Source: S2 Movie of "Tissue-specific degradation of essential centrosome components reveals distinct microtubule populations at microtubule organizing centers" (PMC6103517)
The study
The authors remove chosen proteins only from the intestinal cells of living C. elegans embryos (ZF tag plus gut-expressed ZIF-1) to test their roles at the apical, non-centrosomal microtubule organizing center.

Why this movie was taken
To follow microtubule growth in the E16-stage intestinal primordium (pre-bean to bean stage). Greyscale is endogenously tagged EBP-2/EB1::GFP, which binds growing microtubule plus ends. Depleted proteins also carry GFP and remain outside the gut, adding background, especially tagged AIR-1. Six panels, one embryo each: top, control and MZT-1 gut(-); middle, GIP-1 gut(-) and GN gut(-); ptrn-1(0) (GIP-1 and NOCA-1 depleted, ptrn-1 mutant); bottom, AIR-1 gut(-) and GA gut(-) (GIP-1 and AIR-1 depleted). MZT-1 and GIP-1 are γ-tubulin complex proteins; AIR-1 is Aurora A. Dashed line: intestinal primordium; M and arrowhead: midline, where apical surfaces meet. Stated interval 100 ms for 10 s; printed clock 0.0 to 9.8 s. Scale bar 5 µm.

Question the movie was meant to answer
Where and how do EBP-2 comets move in the primordium, and does this differ between genotypes?

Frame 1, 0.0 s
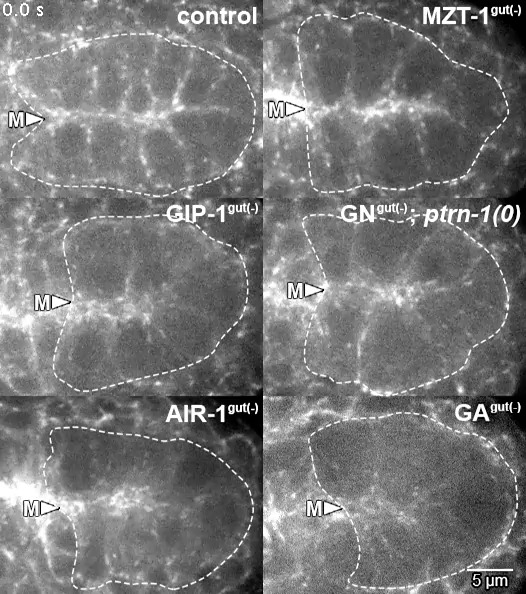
The intestinal primordium is two facing rows of polarizing epithelial cells whose apical surfaces meet at the midline, the future lumen. In other work, these cells have been shown to move microtubule-organizing function from the centrosome to the apical membrane, from which microtubules emanate in parallel arrays (PMC8245128). EBP-2 rides only on growing plus ends, so it reports where polymerization is happening rather than the whole microtubule array. The depletions ask whether this apical site needs γ-tubulin complex (MZT-1, GIP-1), the minus-end proteins NOCA-1 and PTRN-1, or AIR-1.

In the control, EBP-2 forms a narrow, nearly continuous midline band, with puncta strung along lateral cell borders and around dark ovals that are probably nuclei. This fits growth concentrated apically and along the cell sides. The midline stays enriched without MZT-1, and also without GIP-1, in the triple GIP-1/NOCA-1/PTRN-1 loss, or without AIR-1, although there the zone is broader (roughly 3 µm wide, against about 2 µm) and patchier. None of these losses abolishes apical enrichment. GA gut(-) cells keep only faint, scattered midline signal over a still wider zone, so GIP-1 and AIR-1 probably both contribute, together or in parallel, though haze makes comets harder to see there. One frame cannot show comet direction or origin.

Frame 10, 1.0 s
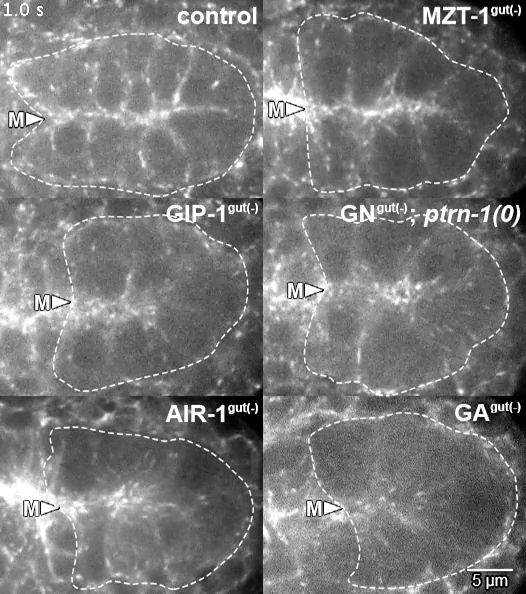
Microtubules grow outward from the apical midline while the overall array holds steady, and one second is enough to show it. In control cells the EBP-2 comets that can be followed move from the midline toward the basal side in both rows, at roughly 0.4 µm/s, and almost none come back (about 24 outward against 1 inward). Plus ends therefore point basally along the cell sides, and the steady midline band probably reflects repeated new growth near the apical surface rather than fixed EBP-2. An elongated comet also creeps basally through the cytoplasm of a posterior cell.

MZT-1-depleted cells show the same outward flow, from a similar band with branches along the cell sides. Most comets also move outward without GIP-1 and in the triple-loss embryo, where faint streaks leave a clustered midline signal. In AIR-1-depleted cells, short streaks fan out from a broad midline patch.

GA cells show distinct short streaks near the midline and oblique to it. Too few can be followed in this second to give a net direction, but losing GIP-1 and AIR-1 has not abolished growth.

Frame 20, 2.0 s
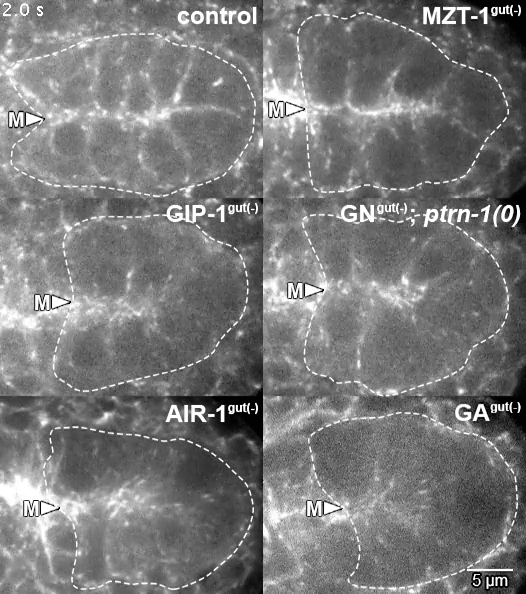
Microtubules keep growing from the apical side toward the basal side in every genotype, along lateral borders and through the cytoplasm. In the triple-loss embryo, an elongated EBP-2 comet on a lateral border, nearly still at first, advances away from the midline by about 0.8 µm in this second, with fainter tips behind it on the same border. Plus-end growth toward the basal side therefore does not need GIP-1, NOCA-1 and PTRN-1, although this comet's starting point is out of view.

Control and MZT-1-depleted cells carry many outward comets on their lateral borders, and the apical band persists as its puncta redistribute. In GIP-1-depleted cells, the leading comet on one lateral border stalls while others follow from nearer the midline. AIR-1-depleted cells keep a fan of short streaks, mostly moving outward.

GA cells also show a net outward movement now, including a comet running basally through the row opposite, at roughly 0.6 µm/s, though fewer can be followed in the haze.

The bright cytoplasmic streak in a posterior control cell advances basally and then pauses, as a plus end that stops and restarts growth might.

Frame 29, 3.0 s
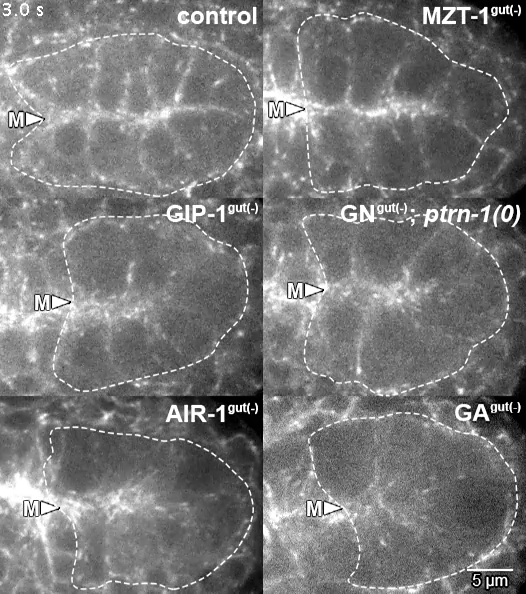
Outward growth along the lateral membranes continues, and single comets can now be followed for seconds. In the triple-loss embryo, the leading EBP-2 comet on the lateral border moves another 0.75 µm or so toward the basal side, at an unchanged pace, with a second and third tip trailing it along the same border. This looks like sustained polymerization of several microtubules on one path without GIP-1, NOCA-1 and PTRN-1. In GIP-1-depleted cells, the leading lateral comet resumes its basal advance after its pause, and brighter signal behind it is a second outgrowing tip.

In control and MZT-1-depleted cells, comets keep leaving along the lateral rows while the apical band persists, as expected if new tips replace those that leave. The control's cytoplasmic comet remains paused. AIR-1-depleted cells keep their fan, and comets also run posteriorly along the midline beyond it.

In GA cells, faint comets move outward from near the midline, some obliquely into the row opposite. Growth still has a basal bias there, but it is sparse and harder to follow in this haze.

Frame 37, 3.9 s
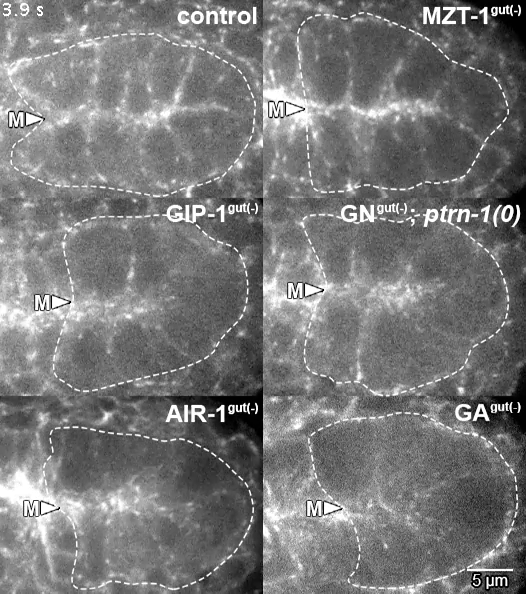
The leading microtubule in the triple-loss embryo has almost reached the basal surface. Its EBP-2 comet has kept moving along the lateral border at about 0.75 µm/s and now lies roughly half a micrometre from the primordium's edge, with no clear slowing. The plus end has therefore grown for about three seconds without GIP-1, NOCA-1 and PTRN-1, and other tips still follow it.

In control cells, the paused comet in the posterior cytoplasm sets off again, moving basally about half a micrometre in this second while it dims, so it is a growing tip that is probably leaving focus or losing EBP-2. Comets on the control's lateral borders keep moving outward. MZT-1-depleted cells keep their sharp apical band and send comets down both cell rows. In GIP-1-depleted cells, the leading lateral comet travels farther from the midline while dimming, and a brighter second tip advances behind it.

AIR-1-depleted cells' fan now looks more punctate as its comets move outward, one of them heading basally through the row opposite the main fan. GA cells keep sparse comets, most of those that can be followed moving away from the midline.

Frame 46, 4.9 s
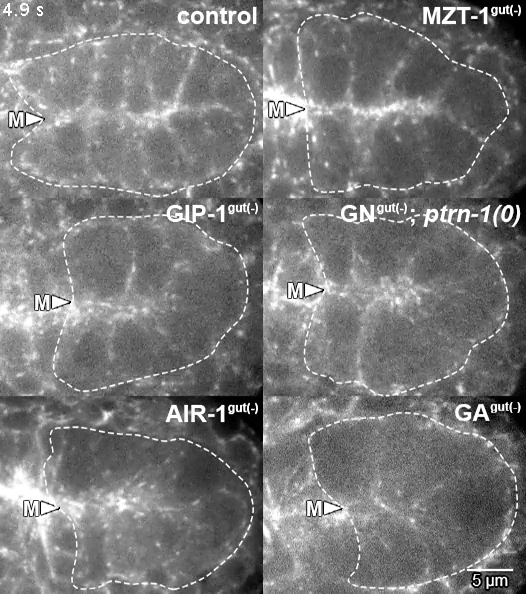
The leading microtubule in the triple-loss embryo finishes its run: its EBP-2 comet reaches the primordium's edge along the lateral border at about 4.5 s and then fades. EBP-2 leaves a tip that stops adding tubulin, so growth probably ended at or near the basal cortex, although tilting out of focus would look similar. The border is not empty behind it, because two more tips are still travelling basally along it. The midline cluster stays populated and its puncta rearrange into a rounder patch. Growth near the apical region therefore continues without GIP-1, NOCA-1 and PTRN-1, but in a broader zone than the control's narrow band.

In GIP-1-depleted cells, the leading lateral tip has grown dim and far from the midline, and the bright signal closer in is a second and third tip moving basally on the same border. Signal on that border thus shifts back toward the midline only because new tips enter it.

Control and MZT-1-depleted cells hold their apical bands, and AIR-1-depleted cells their fan, with comets moving outward in all three. GA cells show a somewhat clearer oblique track at the midline, with tips advancing outward along it, still sparsely.

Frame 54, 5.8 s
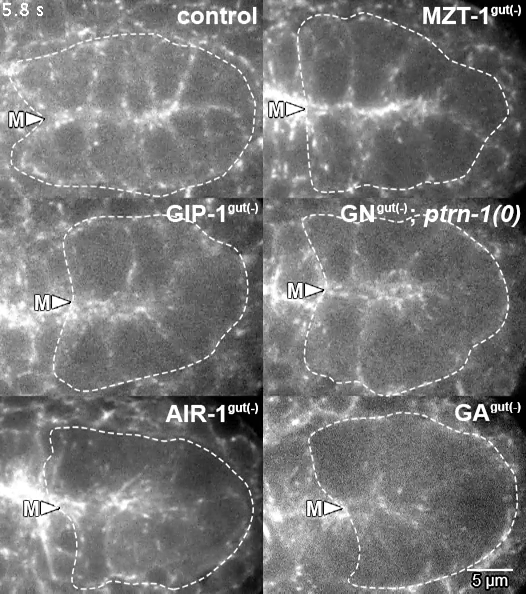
Microtubules keep growing outward from the midline in several directions, and in the triple-loss embryo their departure from the apical cluster is now plain. EBP-2 streaks fan from the posterior side of the cluster into the cytoplasm and advance at roughly 0.6 to 0.9 µm/s, while the cluster loosens and its rounded outline stretches along the midline. Another streak starts to pull away on the opposite side. On the lateral border followed earlier, a second tip has already reached the basal edge and a third is approaching it, so the signal there is new traffic rather than the first tip lingering.

GIP-1-depleted cells gain an oblique track from the posterior midline, and AIR-1-depleted cells resolve longer radial streaks that move outward into both rows, so this is growth from the apical zone toward the basal side. Control and MZT-1-depleted cells keep side branches with comets moving basally; the control band is temporarily fainter and broader.

In GA cells, the oblique midline track breaks into short streaks, and nearly every comet that can be followed is heading outward. Growth continues there but stays sparse.

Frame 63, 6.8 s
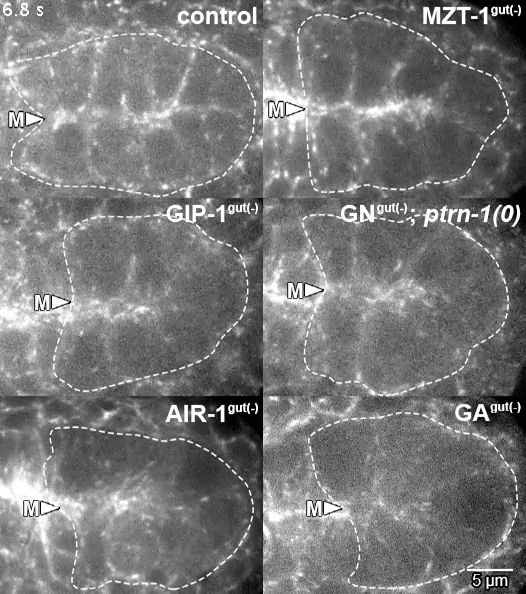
Microtubules grow out of the apical region along cell sides, and the control now shows this near its source. A short EBP-2 streak brightens on a lateral border just off the midline and creeps basally, about 0.3 µm in the second, so one or more plus ends are entering the lateral path slowly. Farther out, other control comets move the same way.

In the triple-loss embryo, a streak pulls away from the loosened midline cluster on the side opposite the earlier fan and advances at about 0.8 µm/s, while that fan fades. Tips thus leave toward both rows of cells. A punctum flares at the basal end of the previously followed lateral border, where the third tip on that path is arriving.

GIP-1-depleted cells lose their posterior oblique track but keep basally moving comets on a lateral border. MZT-1-depleted cells hold their band, and AIR-1-depleted cells their outward-moving fan.

In GA cells, a faint comet appears on a probable lateral border well away from the midline and runs basally at roughly 1 µm/s, so outward growth along the cell sides persists without GIP-1 and AIR-1.

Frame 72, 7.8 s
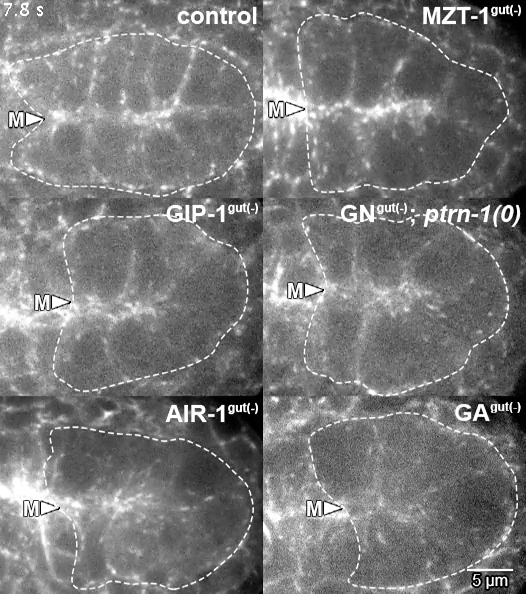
Microtubule growth along the lateral borders becomes easier to see in GA cells. EBP-2 forms a fine line on a border between neighbouring cells, and the comet at its outer end keeps running basally until it nears the basal surface. Some growth therefore still follows the cell sides without GIP-1 and AIR-1, although this tip cannot be traced back to an apical origin. In the row opposite, a short bright comet also moves basally through the cytoplasm at about 0.5 µm/s.

In the triple-loss embryo, short streaks extend from the posterior edge of the midline cluster, and new tips enter the lateral border followed earlier, still moving basally, so that path is being reused. The streak leaving toward the other row advances about another micrometre and dims until it is lost, a plus end that grew clear of the apical cluster.

In MZT-1-depleted cells, a lateral streak brightens as its tips move toward the basal side. Control cells keep a continuous apical band and outward lateral comets, GIP-1-depleted cells a patchy band, and AIR-1-depleted cells their changing fan.

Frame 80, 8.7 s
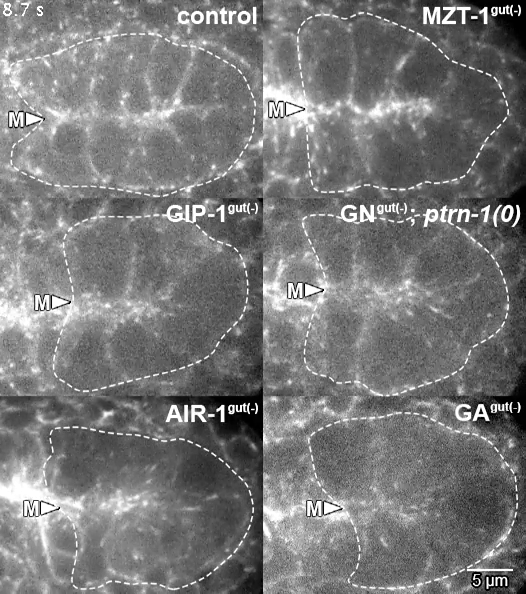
In the triple-loss embryo, microtubules keep growing outward from the loosened midline region into the posterior cells. Several EBP-2 streaks at its posterior edge move farther from it at roughly 0.5 to 0.7 µm/s, all pointing outward, and a fine curved track builds up in the cytoplasm of the opposite row. Plus ends therefore still leave the apical region without GIP-1, NOCA-1 and PTRN-1, through the cytoplasm as well as along lateral borders. The curved track may combine several successive tips.

In control cells, the central lateral border gains signal where it joins the midline while comets already on neighbouring borders continue basally, so new tips enter shared lateral paths at different times. MZT-1-depleted cells similarly brighten a junction between midline and lateral border. AIR-1-depleted cells show elongated comets travelling posteriorly along the midline, beyond the central fan.

In GA cells, the lateral tip completes its run at the basal surface and the line fades to diffuse signal, while a new tip sets out along the same border from near the midline. The short comet in the opposite row keeps advancing basally, so growth is sparse but repeated.

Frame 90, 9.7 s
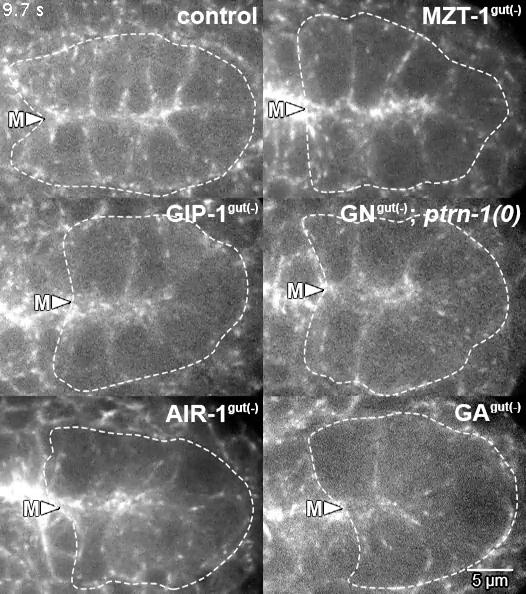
Microtubules again grow along defined paths in GA cells. EBP-2 rebuilds a fine line on a lateral border from the midline region to near the basal surface, with the newest tip moving outward along its apical part, while an oblique track forms posteriorly from the midline into the opposite row. Each spans several micrometres and sharpens within about half a second, too fast for one tip at the 0.5 to 1 µm/s measured here, so several tips, or structures drifting into focus, must contribute.

In the triple-loss embryo, the posterior streaks separate from the midline cluster and then fade, while a punctum persists at the basal end of a lateral border.

Control cells show sharper lateral lines joining a narrow band, with comets still heading basally, and MZT-1-depleted cells a longer lateral streak that advances basally. GIP-1-depleted cells stay patchy; AIR-1-depleted cells keep a changing fan.

Over the movie, apical signal is faintest and most spread out without both GIP-1 and AIR-1, which therefore probably both contribute to it, yet the growth that remains is still directed mainly outward.

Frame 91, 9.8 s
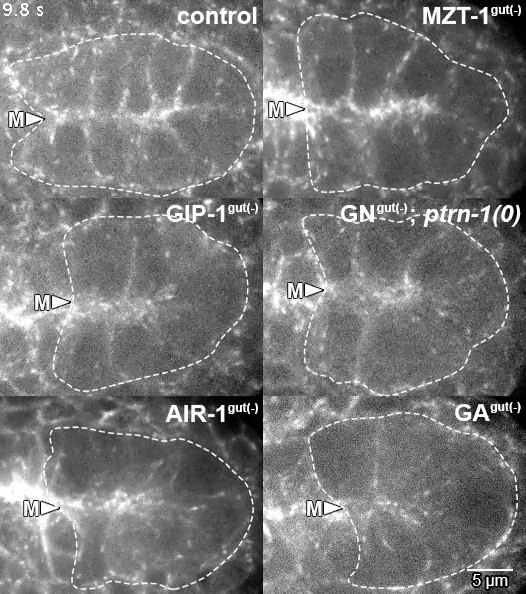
The microtubule arrays do not visibly change in this last tenth of a second. At the 0.4 to 0.8 µm/s typical of these comets, a growing tip would advance well under 0.1 µm, too little to resolve, so the small brightness differences between these two frames cannot be read as growth or loss. The oblique track in GA cells looks more beaded than a moment ago, which fits a row of several tips but is within the noise.

The movie ends with each pattern in place: a narrow apical band with lateral lines in control and MZT-1-depleted cells, a patchier midline in GIP-1-depleted and triple-loss cells, a broad fan in AIR-1-depleted cells, and sparse midline signal with a few tracks in GA cells. Growth thus continues in every genotype and runs mainly from apical to basal in all of them; what differs is how tightly it concentrates apically. With one embryo each, and background that lowers contrast in GA cells, any cooperation between GIP-1 and AIR-1 remains an inference.

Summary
The intestinal primordium's cells grow microtubules from their apical surfaces, which meet at the midline, toward the basal side. EBP-2 marks growing plus ends, so its steady midline enrichment with shifting puncta probably reflects repeated new growth there, while tips that leave travel outward along lateral borders and through the cytoplasm. This outward flow ran through the whole movie in all six embryos. Control and MZT-1-depleted cells kept a narrow band, about 2 µm wide, although the control band was fainter and broader near 5 to 6 s. GIP-1-depleted and triple-loss cells had a patchier zone about 3 µm wide, and AIR-1-depleted cells a broad fan. In the triple-loss embryo, one lateral comet advanced at about 0.75 µm/s and reached the basal edge at about 4.5 s, and two more arrived on the same border by about 7 s. Its midline cluster loosened near 5.8 s while streaks left toward both rows. GA cells had the faintest, most spread midline signal and the fewest comets, yet one tip ran along a lateral border to the basal surface between 6.2 and 8.3 s and others moved outward through the cytoplasm.

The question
The movie answers most of this. Comets move mainly from apical to basal in every genotype: of those followed for more than about a second, those moving away from the midline outnumbered those moving toward it by 91 to 5 in control, 109 to 6 without MZT-1, 70 to 9 without GIP-1, 73 to 8 in the triple loss, 68 to 13 without AIR-1 and 43 to 9 in GA. Some others ran along the midline, notably posteriorly in AIR-1-depleted cells. Typical speeds were 0.4 to 0.5 µm/s in control and MZT-1-depleted embryos and 0.5 to 0.6 µm/s in the others, a difference that single embryos, temperature or tracking could produce. What differs clearly is location: a narrow band with lateral borders in control and MZT-1-depleted cells, broader in GIP-1-depleted and triple-loss cells, a fan without AIR-1, and faint and spread in GA. So these proteins seem to affect how growth is concentrated apically more than which way it points. Many comets' origins are hidden in the bright midline, and the numbers depend on contrast, so GA's lower count may partly reflect haze. Cooperation between GIP-1 and AIR-1 cannot be separated from independent contributions here.

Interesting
1. Successive tips use the same lateral border: three in a row reach the basal edge in the triple-loss embryo (about 4.5, 5.5 and 7 s), and at least three follow one another in GIP-1-depleted cells. Older microtubules or the lateral cortex might guide new growth. Confident of the reuse, unsure of the cause; image tubulin with EBP-2, then perturb lateral polarity or adhesion proteins.

2. Outward polarity survives when apical concentration is weakened, even in GA cells. Another apical minus-end anchor, or residual protein, might orient the remaining microtubules. Moderately sure of the polarity, unsure of the cause; confirm depletion, use an EBP-2 tag distinct from GFP, and follow regrowth after depolymerization.

3. AIR-1-depleted cells send comets radially from a broad midline zone and posteriorly along the midline for up to about 5 µm. AIR-1 might help confine growth sites, but a remaining centrosomal focus or a tilted embryo could look similar. Low to moderate confidence; label centrosomes and the apical membrane, and image in three dimensions.

